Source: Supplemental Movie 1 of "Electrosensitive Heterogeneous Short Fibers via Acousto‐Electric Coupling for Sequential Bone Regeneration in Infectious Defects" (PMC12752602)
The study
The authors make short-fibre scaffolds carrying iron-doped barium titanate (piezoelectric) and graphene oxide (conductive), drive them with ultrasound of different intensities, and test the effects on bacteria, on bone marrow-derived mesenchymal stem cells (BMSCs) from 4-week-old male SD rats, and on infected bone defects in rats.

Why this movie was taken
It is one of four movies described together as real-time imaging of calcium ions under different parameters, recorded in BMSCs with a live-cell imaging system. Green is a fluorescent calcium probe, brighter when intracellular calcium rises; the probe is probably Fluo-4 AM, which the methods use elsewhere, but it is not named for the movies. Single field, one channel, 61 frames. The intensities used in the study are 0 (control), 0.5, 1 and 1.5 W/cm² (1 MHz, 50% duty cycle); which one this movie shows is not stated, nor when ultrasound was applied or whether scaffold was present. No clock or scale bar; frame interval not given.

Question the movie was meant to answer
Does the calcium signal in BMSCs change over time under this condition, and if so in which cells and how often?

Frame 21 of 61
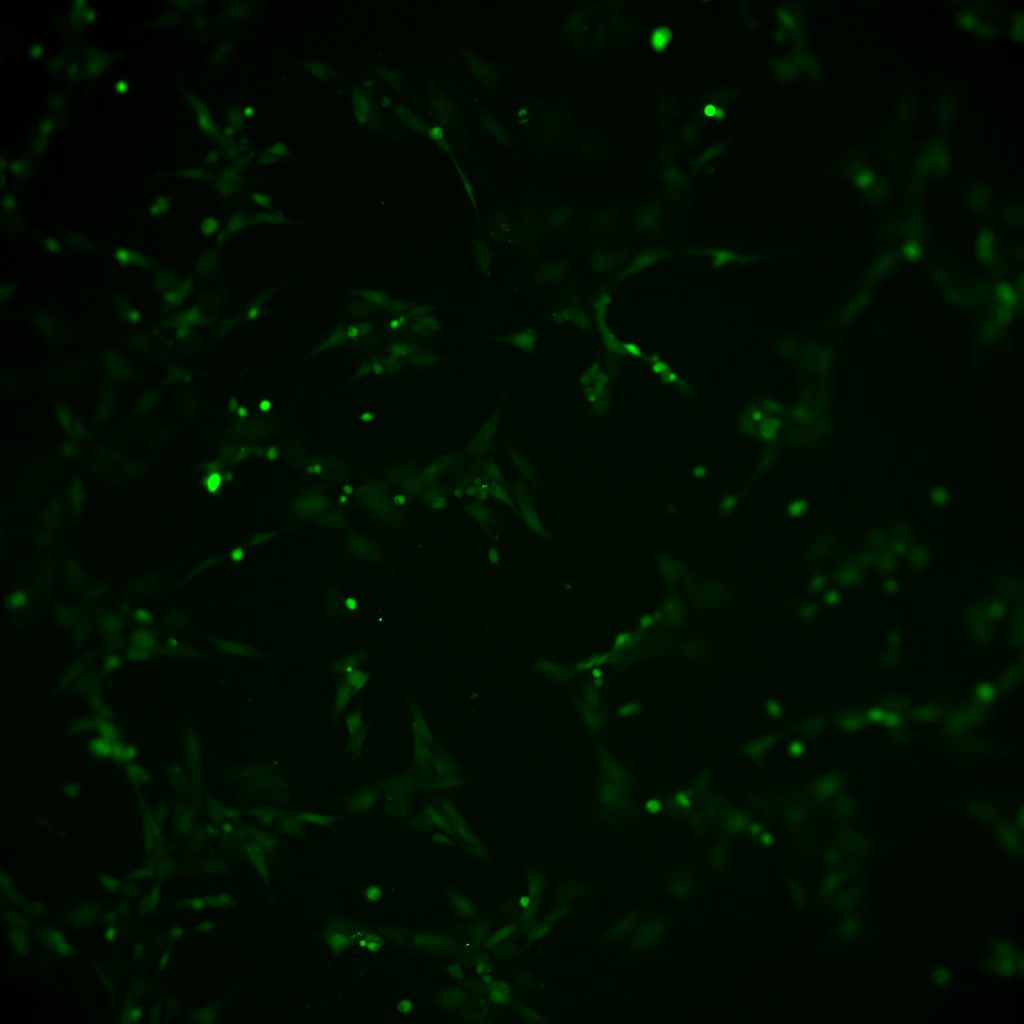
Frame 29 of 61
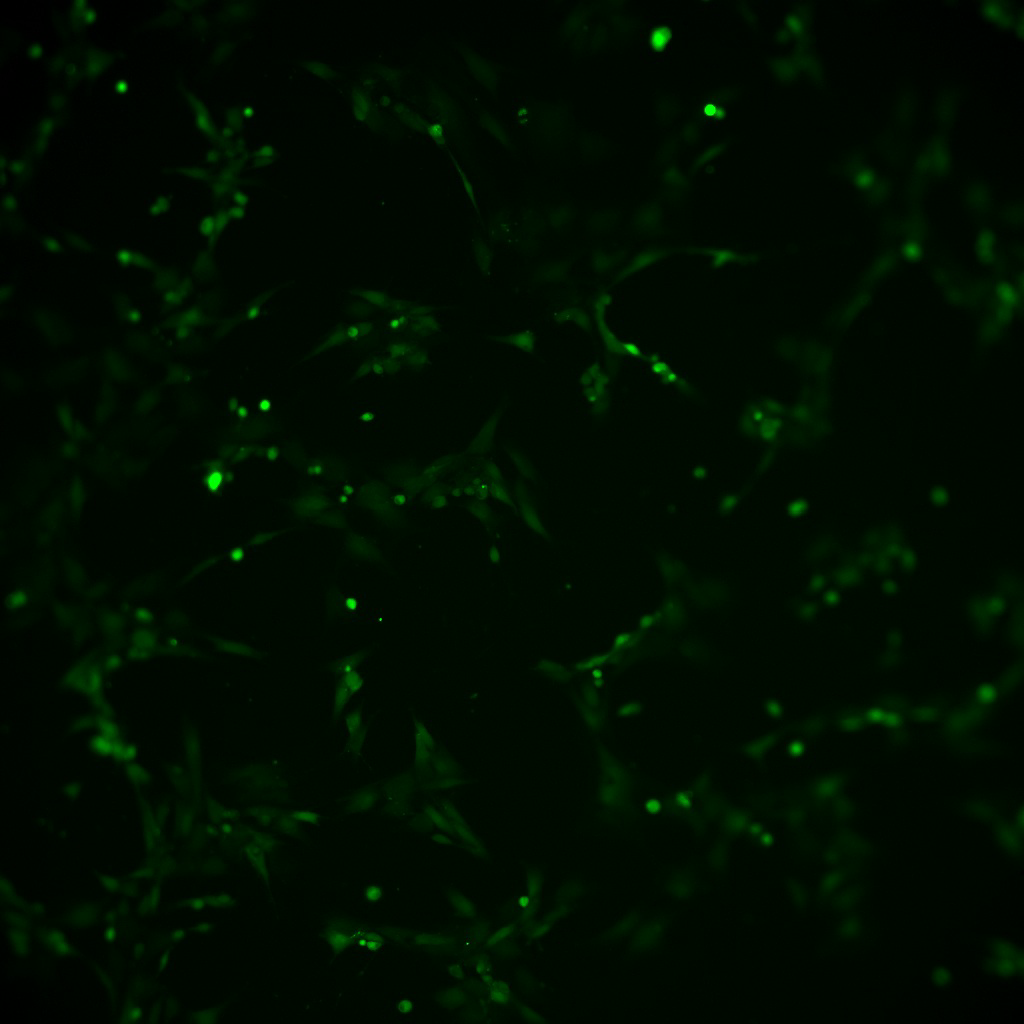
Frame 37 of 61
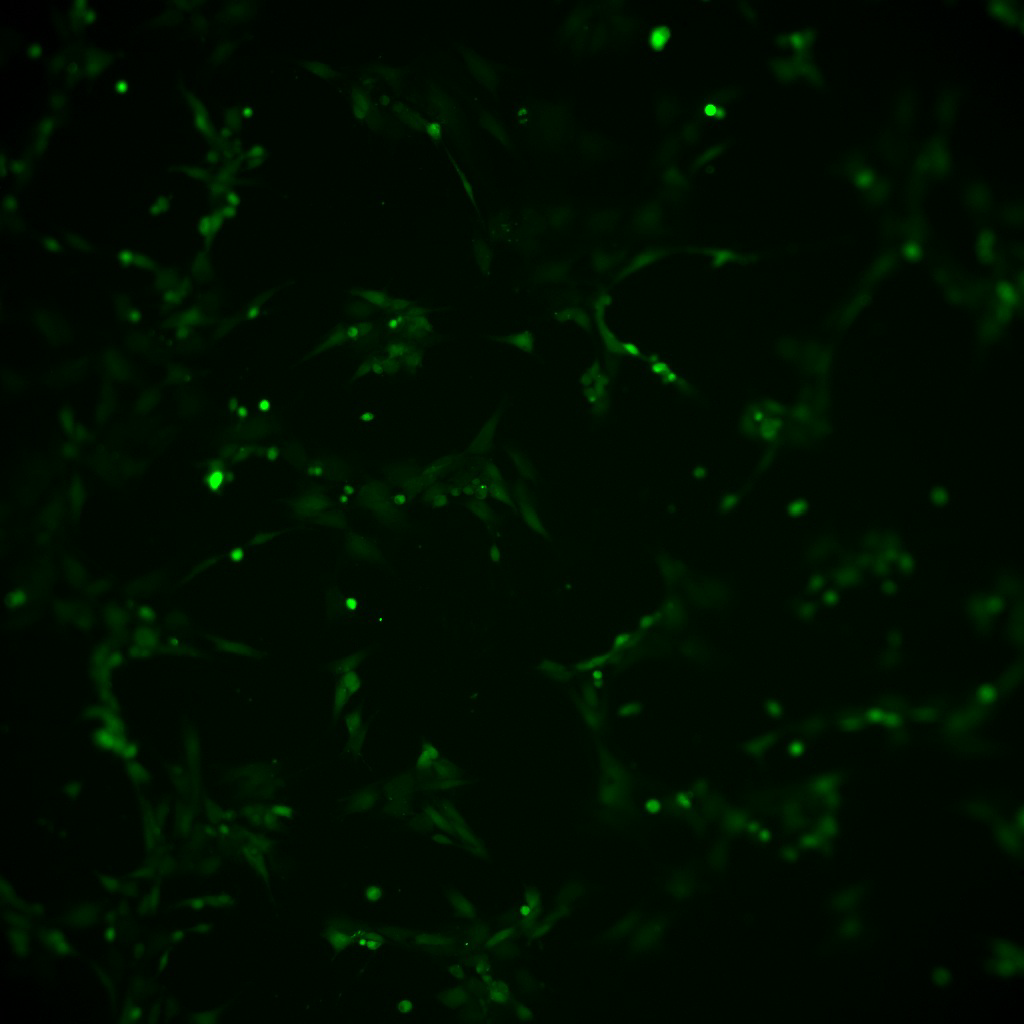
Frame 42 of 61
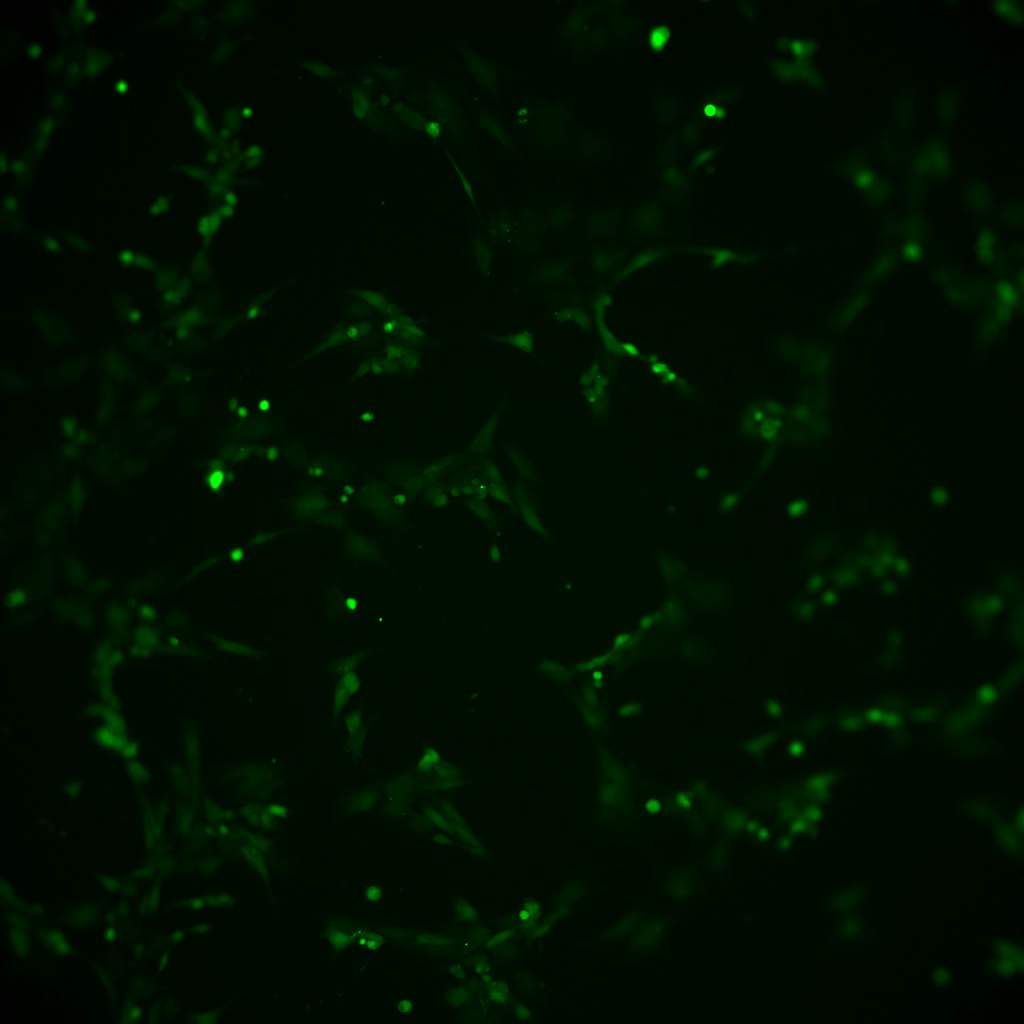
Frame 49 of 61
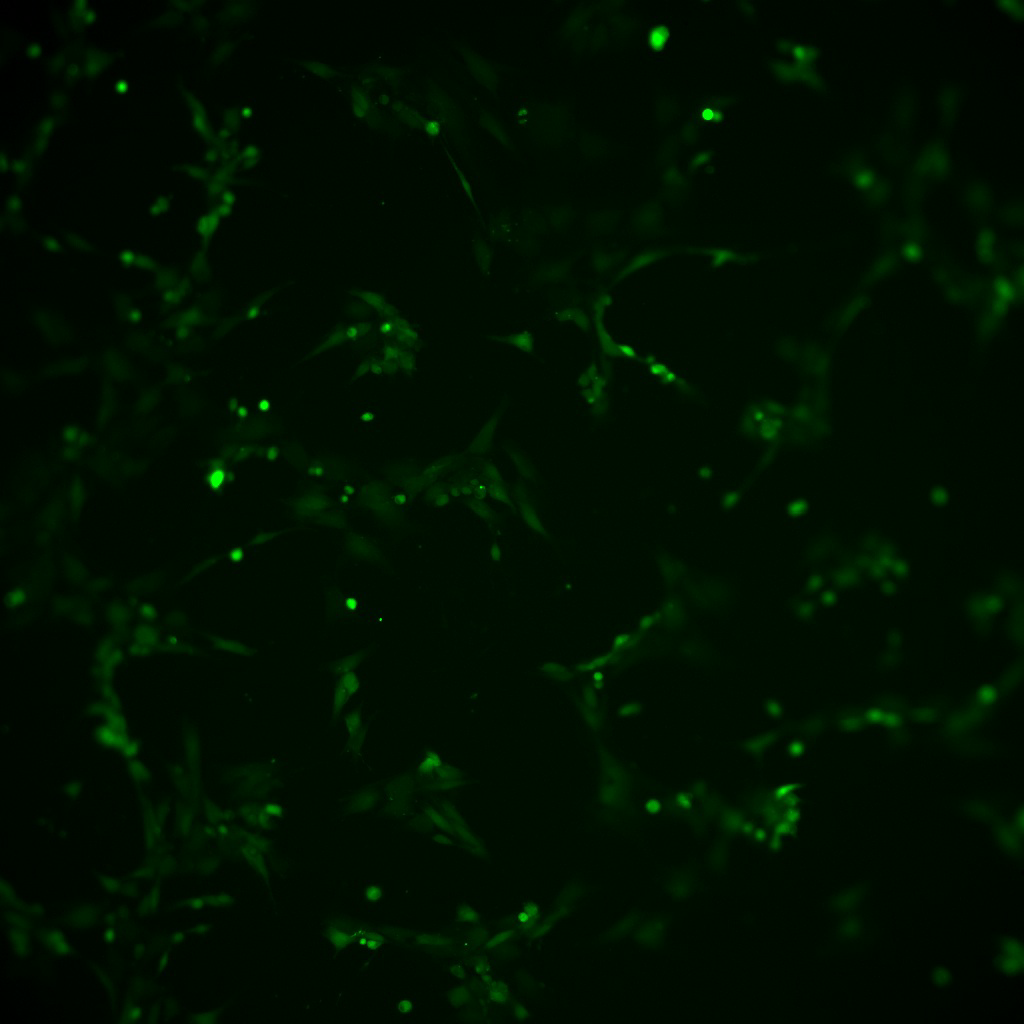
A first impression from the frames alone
A local calcium wave starts in a contracting cell and crosses to neighbours that barely move. One edge cell begins to brighten as it pulls in. At least eight neighbouring bodies brighten one to three frames later, and nearly all recover by about frame 37 while the strand stays compact. A nearly stationary round neighbour also doubles and recovers, so thickening or focus cannot explain everything. Gap junctions, released ATP and stretch-activated entry from the pull are all established routes for such spread; which one acts here is inference. It is the only multicellular calcium event noted in the movie, and it coincides with a shape collapse, so it may be a mechanically triggered wave rather than a direct ultrasound response.

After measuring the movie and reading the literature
Calcium flash spreads through one cell strand
In one strand of rat bone-marrow stem cells a calcium-dye flash starts in one edge cell, appears in touching neighbours one or two frames later and fades within about six frames; in that edge cell the light rises before its edge pulls in.

What cannot be settled comes first: there is no reference dye, no blocker, no stated ultrasound time or frame interval, and this is one strand-wide event, in 1 of 4 movies.

Within those limits the event is real. A broad edge cell lights up at frame 29, about 6-8 bodies on both sides of it are involved by frame 32, and nearly all are back by 37. The strand remains pulled in. Thickening moves light about but does not make it vanish again: summed light in the upper strand rose 2.6-fold and fell to 1.2-fold, and in the lower part, away from the edge cell, 1.41-fold and back to 1.02. A nearly stationary round neighbour reached 1.92 and recovered. An isolated cell and a lower body stayed within 5%. Overall brightness did not step and nothing saturated. Two other groups that compact give only lasting rises of 8-40%. Compaction thus contributes some light, but not a flash that recovers.

The first reading needs three corrections. It said the cell brightens as it pulls in. Light around it doubles at frame 29 with no inward shift of its edge at any of four thresholds; retreat starts at frame 30. Calcium first is therefore likelier in this cell. Against that, there is faint brightening and a creep of up to two pixels at frames 26-28, and another cell shortened before it flashed, so the order holds in 1 of 2 cells measured. Second, the movie has another small flash involving touching cells, near the centre at frames 37-41. Third, 'at least eight' neighbours is not firm.

The first cell leads its neighbours by one to two frames, but among the neighbours arrival does not follow distance (rho 0.32, p 0.48). Spread from the first cell is likely, a graded wave is not shown. Gap junctions, ATP, stretch by the retracting cell and a shared stimulus all remain open.

The 14 strongest hits in the three other movies are mostly modest single-cell changes without spread. The paper claims stronger and more frequent oscillations under ultrasound and plots averages and line-scan sparks; Figure 8, Scheme 2 and the supplement add no such event. Calcium and force waves travelling together are already described in fibroblasts (abstract), and mechanically triggered calcium waves are widely reviewed. What remains is one well-measured example in rat marrow stem cells, and a caution that local, contraction-linked events enter such recordings.

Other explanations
1. Thickening or compaction only, 0.05. Against: summed light recovers while the shape change is permanent; 2 of 2 other compacting groups measured show no recovering whole-group flash: upper left, lasting 8-23% rise, lower right, lasting 30-40%. For: those lasting rises show that compaction alone can add up to 40% in my measure, so small neighbour rises (bright body 1.36, b2 and rowUR 1.12-1.13) are weak by size alone; their recovery is the argument.
2. Focus or illumination, 0.03. Against: no global step; isolated cell and lower body within 5%.
3. Contraction triggers the flash in the first cell, 0.25. For: the cell at (208,647) shortens from 50.6 to 46.9 px by frame 49 before its flux rises at 50-51; slight creep of the edge before frame 29. Against: light doubles at 29 with no inward shift.
4. Retraction of the first cell stretches neighbours, 0.3. For: it starts at frame 30, neighbours follow at 30-31. Against: the 2 other collapses gave no such flash. Gap junction or ATP spread (established routes), together about 0.45, also untested.
5. All cells answer one shared stimulus independently, 0.2. Against: only this patch responds, with a lead cell. For: no graded order among neighbours, unknown ultrasound timing.

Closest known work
Nearest: PMC13738475 (opened; only the abstract is available): force waves and calcium waves travel together between fibroblasts in collagen; gap-junction or Piezo1 block impairs them. Same: local spread of calcium coupled to contraction in connective-tissue-type cells. Differs: recurrent oscillations, fibroblasts, 3D gel. Left as new: only one unlabelled example in rat BMSCs.
PMC12153901 (opened, passages; review): mechanically started intercellular calcium waves; says apyrase abolishes them in human MSCs and focused ultrasound starts them in PC-3 cells.
PMC4337650 (opened, passages): laser-tweezer traction gives calcium signals in human MSCs; searching it for apyrase or intercellular spread found nothing, so the review's statement was not confirmed there.
PMC3653915 (opened, passages): contraction cycles correlate with calcium oscillations in myofibroblasts; no spread in the passages read.
PMC11498225 (opened, passages): macrophage touch raises fibroblast calcium in seconds, contraction within minutes.
PMC4873241 (opened, passages): gap-junction calcium signalling and contraction in endothelial networks under histamine.

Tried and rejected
A check failed on array size; rerun as a check. Centroid tracking jumped between bodies for b2 and, late, for the edge cell, so fixed or small-shift ROIs and summed light were used. Speed rejected: interval and scale unknown. A graded wave front rejected: no distance order among neighbours. 'Only multicellular event' rejected: the group near (416,328) also flashes. Lower-right collapse as a second wave rejected: its brightening persists. Control region fluxes in a check were noisy (0.83-1.15) because the integer background percentile steps; single-cell ROIs were used instead. In Movie 3 several hits fall in the first ten frames, during a changing exposure; one at (864,160) rises to about 1.45 twice but stays in one round cell.

